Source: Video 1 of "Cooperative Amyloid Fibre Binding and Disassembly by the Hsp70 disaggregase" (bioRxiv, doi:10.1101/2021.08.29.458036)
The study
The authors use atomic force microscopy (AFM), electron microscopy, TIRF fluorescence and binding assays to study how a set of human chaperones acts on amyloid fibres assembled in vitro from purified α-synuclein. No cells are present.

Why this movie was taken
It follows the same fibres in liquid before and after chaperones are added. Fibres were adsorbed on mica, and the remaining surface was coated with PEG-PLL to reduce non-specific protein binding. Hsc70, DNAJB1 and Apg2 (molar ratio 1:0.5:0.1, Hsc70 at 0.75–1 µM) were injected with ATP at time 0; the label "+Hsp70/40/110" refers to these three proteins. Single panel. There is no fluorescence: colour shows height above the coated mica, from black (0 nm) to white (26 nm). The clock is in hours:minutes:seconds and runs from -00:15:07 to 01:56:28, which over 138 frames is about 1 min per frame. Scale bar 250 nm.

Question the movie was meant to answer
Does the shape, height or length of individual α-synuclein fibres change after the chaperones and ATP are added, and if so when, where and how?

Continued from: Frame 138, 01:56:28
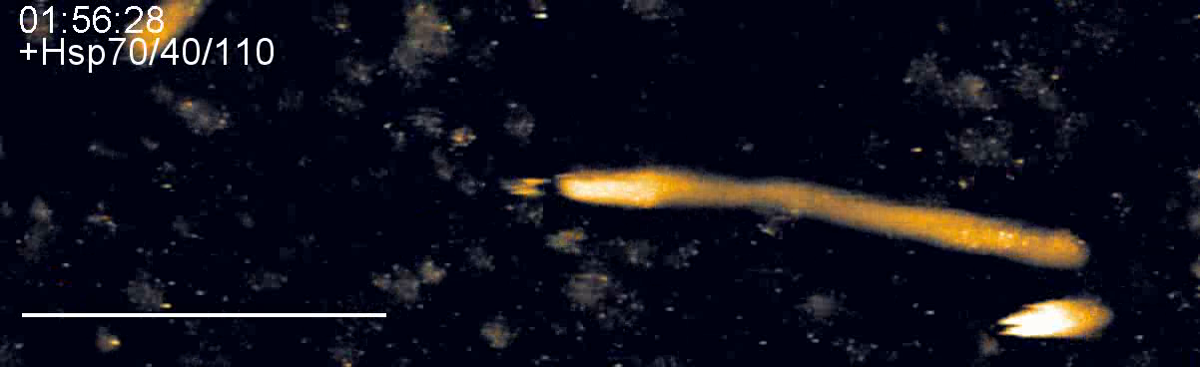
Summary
An α-synuclein fibre is a stiff β-sheet stack with flexible tails. In other work, DNAJB1 binds these tails and recruits Hsc70, whose crowding is thought to pull molecules out, while Apg2 speeds Hsc70's release (PMC11955550). Here the bare fibre, about 0.71 µm long and tallest at one end, stayed stable before injection. By 00:02:28 it was wider and fuzzy-edged, probably from soft, mobile chaperones, but its crest was not taller. The coat then slimmed, remaining thickest on the tall end. For an hour it rearranged without visible shortening, so binding alone was not enough.

At 01:02:19 the tall end rose suddenly. It then tapered, vanished and partly regrew, showing that lifting or bending contributed. Between 01:15:37 and 01:17:31 its visible tip moved about 125 nm inward, and by 01:19:25 the end was about 155 nm short of its original position. A notch that deepened from 01:09:55 probably became a break by 01:25:07. The outer segment, 190 nm long at 01:19:25, lost about 100 nm between 01:24:10 and 01:26:04, then dwindled unevenly to streaks by about 01:51. About 365 nm of continuous fibre remained at 01:56:28, its opposite end in place. Crowded Hsc70 probably destabilised one end cooperatively, but tip forces may have helped.

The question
Yes: shape, height and length all change, in two phases. Frames 00:02:28–00:09:07 show widening from about 21 to 26–37 nm, compared with the smooth fibre at -00:15:07; only the already tall end clearly gains height, by 00:09:07. Most of the later high and low pattern follows relief already present on the bare fibre. At 01:02:19 the length is unchanged. Frames 01:03:16–01:26:04 then show loss from one end in bursts, each preceded by tall growth of the segment about to go, and a probable mid-fibre break. By 01:56:28 about half the length is gone, while the opposite end has hardly moved.

The movie answers when and where clearly, but how only partly. Height cannot identify the proteins, and extraction cannot be fully separated from detachment under the tip. There is one long fibre and no control without ATP.

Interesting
1. Only one end failed here. Fibre ends are structurally different, so chaperones may prefer one; but this end was also tallest before chaperones arrived, so a pre-existing irregularity or weaker grip on the mica could explain the choice. In the companion movie a longer fibre lost length near both original ends and in the middle. Low confidence. Test: mark polarity by seeded growth with labelled α-synuclein, then score which end shortens.

2. The new end at the break held for about 31 minutes while the outer segment dwindled. In the companion movie one new end made by a mid-fibre loss also held for over an hour. In bulk, these chaperones are reported to remove monomers from fibril ends with little fragmentation (PMC8516981), so a break on a surface may be partly mechanical, and a new end may need its own lag or chaperone cluster. Low confidence. Test: cut fibres before adding chaperones and compare fresh with original ends, imaging labelled Hsc70 alongside.

3. The end became taller just before tapering, and the outer segment became tall before dwindling. Height gain could mark dense Hsc70 prying protofilaments apart, or simply lifting off the mica. Yet the mid-fibre block has been tall since 01:09:55 and had not shortened 46 minutes later, so tallness alone does not predict loss. Test: combine AFM with TIRF of labelled Hsc70 and α-synuclein, vary surface attachment and scan force, and repeat without Apg2 or ATP.

